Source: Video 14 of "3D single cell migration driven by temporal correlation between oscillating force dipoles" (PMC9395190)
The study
The authors film single fibroblasts inside a soft, elastic, cell-derived matrix (a protein meshwork left after a fibroblast layer is lysed). They measure how the cells deform the matrix and use drugs and a laser to test what governs their movement.

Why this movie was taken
It is part of the laser experiments, in which a pulsed infrared laser (800 nm, 100-200 ms point exposures) makes small local cuts in the cortex of a polarized cell. Cuts are made one after another, alternating between the two sides of the nucleus; arrows mark them. The cell is probably an NIH3T3 mouse fibroblast, but the caption does not name the line. Single panel, grey transmitted-light image; no fluorescent marker is visible in the frames seen. The printed clock is mm:ss, running from 00:00 to 09:53. Scale bar 25 µm. The exact cut times are not given in the caption.

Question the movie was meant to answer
What do the cell and the matrix around it do after each local cut, and does the cell's position change over the series?

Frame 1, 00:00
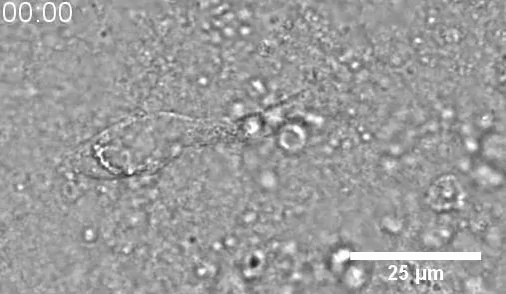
A single fibroblast lies stretched in an elastic meshwork of matrix proteins, probably mainly fibronectin and collagen, left behind by lysed fibroblasts. From other work, actin and myosin II beneath the membrane and in stress fibres generate contractile force, and integrin adhesions pass it to the matrix. The two ends of the cell then pull against each other through the cell body, while the strained matrix pulls back like a spring. Net movement requires this balance to break, for example when one end contracts more strongly or loses its grip. The laser cuts test this by weakening the cortex on one side of the nucleus and then the other; the grainy matrix texture can serve as a natural strain marker.

Here the cell is elongated and asymmetric, at least 35 µm long. A broad body, about 11 µm across, holds what is probably the nucleus, bordered by refractile granules that are likely perinuclear vesicles. It tapers briefly at one end and at the other narrows into a long granular extension, beside which a thin straight line may be a process or a matrix fibre. No arrow or cortical gap is visible, so this looks like the baseline before cutting. One frame cannot reveal which end leads or how much tension the cell carries. The round bodies near the extension may be debris from lysed cells.

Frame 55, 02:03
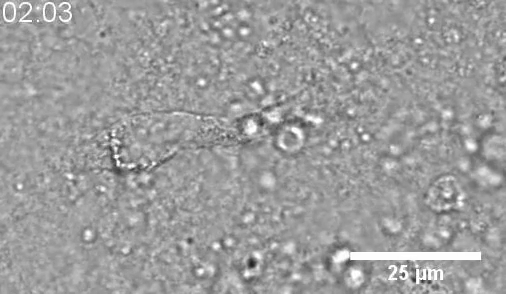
The fibroblast contracted after a delay, and its body was drawn toward the uncut end as the short, tapered end gave way. At 00:06 the first cut produced a bubble about 3 µm wide, probably laser cavitation, just beyond the visible tip; the taper therefore probably continues as a process too thin to see at baseline. The bubble was gone by 00:07, yet the cell looked almost unchanged at 00:33. Over the next minute the taper's smooth edges collapsed into granular residue and the perinuclear granules shifted about 3 µm toward the long extension. The shift peaked near 01:33 and had begun to ease by 02:03.

The lag argues against a purely elastic snap, and the matrix points to active pulling. From about 00:38 to 01:18, grains around the neck and extension were drawn roughly 0.2–0.3 µm closer to those behind the rear. Passive release of the cut end should instead have let the matrix at the extension recoil away. Probably actomyosin contraction rose while rear adhesions yielded. In another fibroblast of this study, actin at a laser cut dipped and then reached about 1.5 times its starting level within about a minute, a similar delay.

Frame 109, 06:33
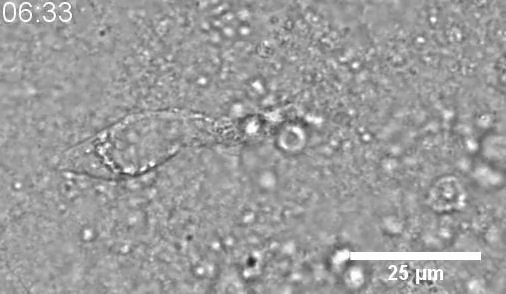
The fibroblast relaxed from its contraction and recovered its hold on the injured end. Between 02:03 and about 04:18 the perinuclear granules moved roughly 2 µm back toward that end, then a little further by 05:38, cancelling most of the earlier shift. Over the same period the matrix around the neck and extension moved back away from the cell, regaining its starting spacing by about 03:30. The elastic matrix was therefore unloaded as the pull eased, and its recoil may have helped to return the body.

A thin lower edge was visible again along the old path by 03:33, and by 06:33 a smooth, pointed taper extends about 8 µm beyond the granules. This quick rebuilding suggests that retraction fibres and some adhesions survived, so the rear had been released only in part. Probably the membrane resealed and actin and myosin reassembled in the cortex.

Late in the interval, between 05:48 and 06:33, the thin straight line along the far extension became shorter and fainter, and granules there bunched closer together. No arrow or bubble accompanies this, so it was spontaneous or due to focus.

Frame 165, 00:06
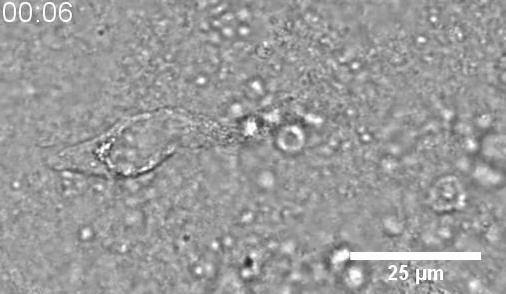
The fibroblast stayed near force balance through the late recovery, then received its second cut on the opposite side of the nucleus. From 06:33 to 09:53 the perinuclear granules and rebuilt taper barely moved relative to nearby matrix grains, so traction at the two ends was probably nearly balanced, though one end could also simply be well anchored. The matrix on the extension side eased outward by a further 0.2 µm or so, either as remaining tension drained away or as slow drift of the gel.

The clock then restarts, with the granules already packed more tightly and about 1 µm nearer the extension, so the cell moved during an unrecorded break. At 00:06 an arrow labelled "2nd Ablation" marks the lower edge of the neck joining the body to the long extension. No bubble or gap is visible, and the body has not recoiled since the restart. The neck's granules look more streaked than before the break, which the gap between recordings could explain. If the first response is a guide, weakening here should let the body shift toward the tapered end after a delay.

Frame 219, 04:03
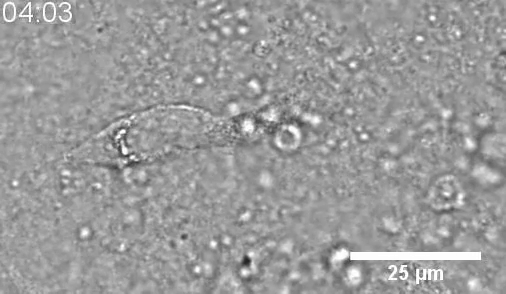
The fibroblast is moving toward the side of the second cut, so my prediction of a shift toward the tapered end was wrong. Measured against nearby matrix landmarks, the perinuclear granules had moved up to about 1 µm by 01:03 and about 3 µm by 01:48, mostly in one quick step between 01:00 and 01:30. They paused until 03:18, then moved again, reaching nearly 4 µm by 04:03. The body pushed into the neck, which shortened, and a shallow notch began to form on the cut side. The taper behind thinned to faint edges as the quick step began.

The matrix moved with this step: between about 00:55 and 01:33 grains around the extension came roughly 0.2–0.4 µm closer to those behind the rear, and by 04:03 they had not sprung back. This fits a contraction better than simple weakening of the neck, which should have let the opposite end win. A good guess is that calcium entered through the wound: raised calcium activates RhoA and ROCK in NIH3T3 fibroblasts (PMC11548655) and promotes adhesion disassembly in other cells (PMC7159923), so it could strengthen pull and loosen the rear together. Spontaneous rear release is an alternative. Persistence of the displacement remains to be seen.

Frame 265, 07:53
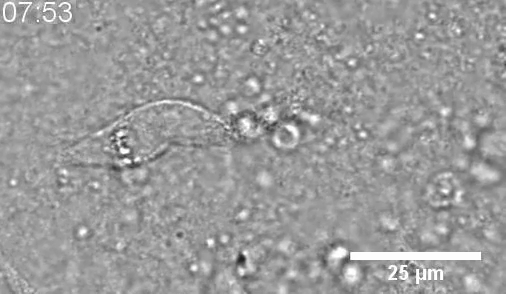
The fibroblast held the position it gained after the second cut and settled into a new force balance. Measured against nearby matrix landmarks, the perinuclear granules moved no more than about 0.5 µm from 04:03 to 07:53. By contrast, after the first cut the cell had won back most of its displacement within about four minutes.

The cell reshaped instead of travelling. The shallow notch in its lower edge, on the side that was cut, sharpened from about 04:30 into a distinct concave kink while the opposite edge arched outward by nearly 1 µm. The smooth body also filled much of the granular neck. In other fibroblasts, concave edges form where contractile actin spans two adhesions, so cortex on the injured side has probably resealed and is under tension; nuclear rotation or a focus change could contribute.

The trailing taper, faint at 04:03, regained clear edges by 07:53. Rear traction is probably returning, enough to stop the body but not pull it back. The matrix on the extension side stays drawn in by roughly 0.2–0.3 µm compared with its spacing before the cut, so the cell is probably still pulling on it, unlike after the first cut, when the matrix relaxed.

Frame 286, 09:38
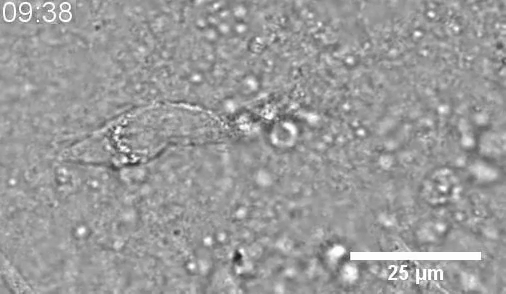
The fibroblast stayed in its new position, so the displacement after the second cut has now lasted more than five minutes. Once the slight drift of the whole field is subtracted, the granules beside the nucleus have moved no more than about 0.5 µm, and the concave kink on the cut side remains. The cortex there is therefore probably intact and still carrying tension, balanced by traction at both ends.

Inside the cell, the granules opened from a compact cluster into a crescent along the rear of the nuclear region, mostly between 09:03 and 09:38. Vesicle transport along microtubules or slight nuclear rotation could do this. The trailing taper is more sharply outlined, consistent with continued re-anchoring, although a small focus change could explain part of both changes.

Matrix landmarks on the extension side crept a further 0.2–0.3 µm toward those behind the rear, with no new cut. More distant landmarks ahead of the cell moved with them, so slow drift of the gel is as likely as a renewed pull.

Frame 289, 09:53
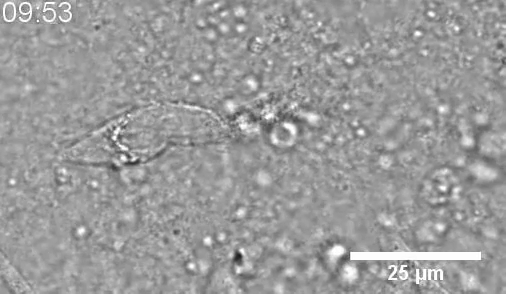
The fibroblast is still in force balance at its new position: over these 15 seconds the body outline, the rear taper and the concave kink on the cut side stayed in place relative to neighbouring matrix bodies. The displacement of roughly 4 µm after the second cut is therefore kept to the end of this stretch, whereas most of the shift after the first cut was recovered. With only one cut on each side, this difference could reflect where the cortex was injured, or simply how firmly each end was anchored.

The crescent of granules beside the nucleus persists, with slightly looser spacing, so the rearrangement was not a single-frame flicker; small vesicle movements or focus could explain the remaining change. The matrix shows no further strain over these seconds, which fits a steady pull rather than a new contraction.

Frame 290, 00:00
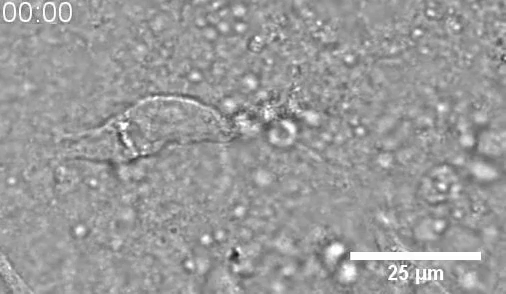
The fibroblast kept its gained position but changed shape across another clock restart, probably the start of the third-cut recording. The time between recordings is unknown, so the speed of this change cannot be read. No arrow, bubble or gap is visible, so this serves as a new baseline.

The rear taper no longer closes to a point. Its upper edge now curves inward and flares away from the lower one, leaving the rear open over about 4 µm. Concave edges like this usually form between separate adhesions under contractile tension, so the rear has probably re-anchored more broadly, extending the traction recovery I inferred earlier. The nuclear region arches about 1 µm further outward, and the kink on the previously cut side is shallower, so that local tension has probably eased. The granules have packed from a crescent into a short bar about 1 µm closer to the extension, while the neck stayed put, which suggests internal rearrangement rather than travel. A focus change could contribute.

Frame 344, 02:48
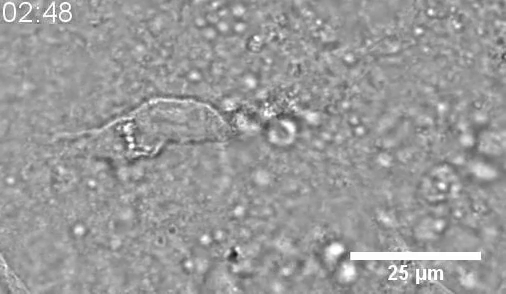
The fibroblast released part of its rear grip after the third cut, but its body has barely moved. At 00:06 the arrow marks the upper edge of the rear taper, back on the side of the first cut. Little in the cell changed through 00:33. By 01:18 the opposite, lower rear edge was breaking up, and by 02:48 only fragments remained beside a rounded corner of the body. The targeted upper edge stayed continuous and straightened, while the nuclear arch flattened by about 0.5 µm.

One reading is that the cut upset the tension shared by the two rear edges: the lower adhesions yielded within a minute or so and the load passed to the upper strand. Spontaneous release or focus could contribute.

The delay resembles that after the first cut, but the granules shifted only about 0.5 µm toward the extension, instead of 3 µm, and spread into an L along the new corner. The surviving upper strand probably restrains the body. The broad rear anchoring I inferred was therefore short-lived. The matrix shows no contraction this time; landmarks ahead of the cell moved about 0.1–0.2 µm away from those behind it by 00:53, which suggests lost tension but is close to the limit of detection.

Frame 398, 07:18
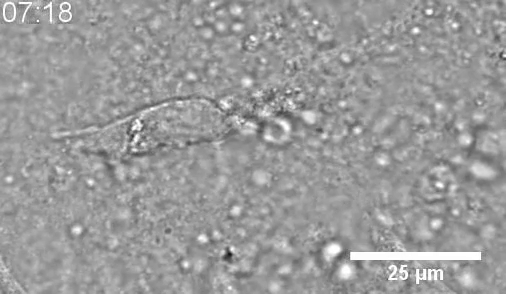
The fibroblast rebuilt its lower rear edge, then contracted and moved toward the long extension while its upper rear strand drew in. The lower rear edge was visible again by 03:33, and by 07:18 it reaches about 10 µm behind the granules. The break-up I described was therefore temporary; as after the first cut, membrane and some adhesions probably survived.

Relative to matrix landmarks, the granules barely moved until about 05:03, then advanced roughly 1.5–2 µm toward the extension by 07:18. The nuclear arch sank on its rear side and its peak shifted forward, while the kink and rounded corner below smoothed out. The tip of the upper rear strand retreated toward the body by about 2 µm over the same period, after starting to draw in at about 03:45, so part of the rear did slide or let go.

The matrix shows why the body moved: between about 05:03 and 06:18, landmarks around the extension were drawn roughly 0.3 µm toward the rear, and most of the body's advance followed. A renewed contraction against a yielding rear strand is therefore the best guess. It began five minutes after the cut, so the cut may not have caused it.

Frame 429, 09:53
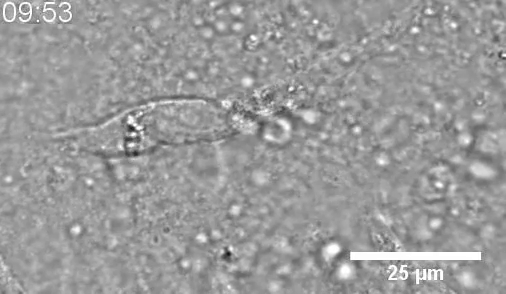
The fibroblast held the position it had gained while its rear reshaped around the nucleus. Relative to matrix landmarks, the granules moved less than about 0.5 µm from 07:18 to 09:53. As after the second cut, a short advance has given way to a new force balance instead of recovery, so pull toward the extension is probably matched by the rebuilt rear grip. After about 08:48, matrix just ahead of the cell eased back by roughly 0.1–0.25 µm, so the contraction was probably relaxing without the body losing ground.

Along the upper edge, the straight slope gradually became a concave taper meeting a steeper shoulder beside the granules, while the arch flattened toward the front. The rear side of the nuclear region therefore bulged back out by roughly 0.5–1 µm, so the sinking I reported was temporary. Tension along the re-anchored rear strand could produce this shape, with nuclear repositioning as an alternative.

The granules had formed a column behind the nucleus by about 09:08, above a more continuous lower edge. The dark lower part of this column at 09:53 is not a cell structure: a floating particle drifted up to the cell from 09:08 and lies over its lower edge in the last frame.

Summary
A fibroblast moves by contracting between adhesions at opposite ends while the elastic matrix resists. Three recordings, each with its own clock, test this balance.

After the first cut, at the short rear taper (00:06), the cell was quiet for half a minute. Then the rear edges broke up, the body shifted about 3 µm toward the long extension, and matrix around the extension was drawn in by 0.2–0.3 µm (00:38–01:18). Matrix and body largely returned by about 04:18 as the taper re-formed.

After the second cut, at the neck (00:06), the body advanced nearly 4 µm toward the cut by 04:03, mostly in one quick step near 01:00–01:30. The matrix was again drawn in, but stayed so, and the body held to 09:53 with a concave, probably tensed edge on the cut side.

After the third cut, at the rear again (00:06), one rear edge fragmented by 02:48 and was returning by 03:33, with little body movement. From 05:03 to 07:18 the matrix was drawn in, a rear strand shortened and the body gained about 1.5–2 µm, then held to 09:53.

The delayed matrix pulls suggest pulses of contraction, probably actomyosin, combined with partial rear release, rather than elastic recoil alone.

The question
The movie answers this in large part. The cell's position changes: against nearby landmarks, the perinuclear granules end about 8 µm closer to the extension (first 00:00 versus last 09:53). About 1 µm and 1–1.5 µm of this accrued during the two unrecorded breaks. The first rear cut sent the body away from the injury, reversibly; the neck cut drew it toward the injury and it stayed. After the third cut the advance came five minutes late, so its link to the cut is weak. The body therefore advanced stepwise, with one reversal.

The matrix deforms too: landmarks at the two ends converge by a few tenths of a micrometre when the body moves, and relax only after some steps. The rear end moved little overall, so this is clearer as body translocation than whole-cell migration. With one neck cut, two rear cuts and no uncut control, causation is unproven.

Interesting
1. The ring-shaped body beside the extension moves with its immediate neighbours and ends roughly 0.5–0.9 µm closer to the cell than landmarks several micrometres away. The cell is probably hauling in a patch of attached matrix, and does not fully release it. Moderate confidence; slow gel drift contributes. Test: label fibronectin or embed beads, then lyse the cell and look for recoil.

2. Rear edges collapsed by 01:18–02:48 and returned by 03:33 after both rear cuts, near their old paths. Surviving retraction fibres and adhesions may guide rebuilding. Moderate confidence in the pattern, low in the mechanism; focus may contribute. Test: image membrane, paxillin and F-actin during cuts.

3. The first two cuts were followed by 30–50 seconds of quiet before contraction. In another fibroblast of this study, actin built up at a cut within about a minute, so the delay may be the time needed to recruit contractile cortex. Moderate confidence in the delay, low in the cause. Test: image calcium, RhoA activity and myosin during cuts, with ROCK inhibited and with sham exposures.

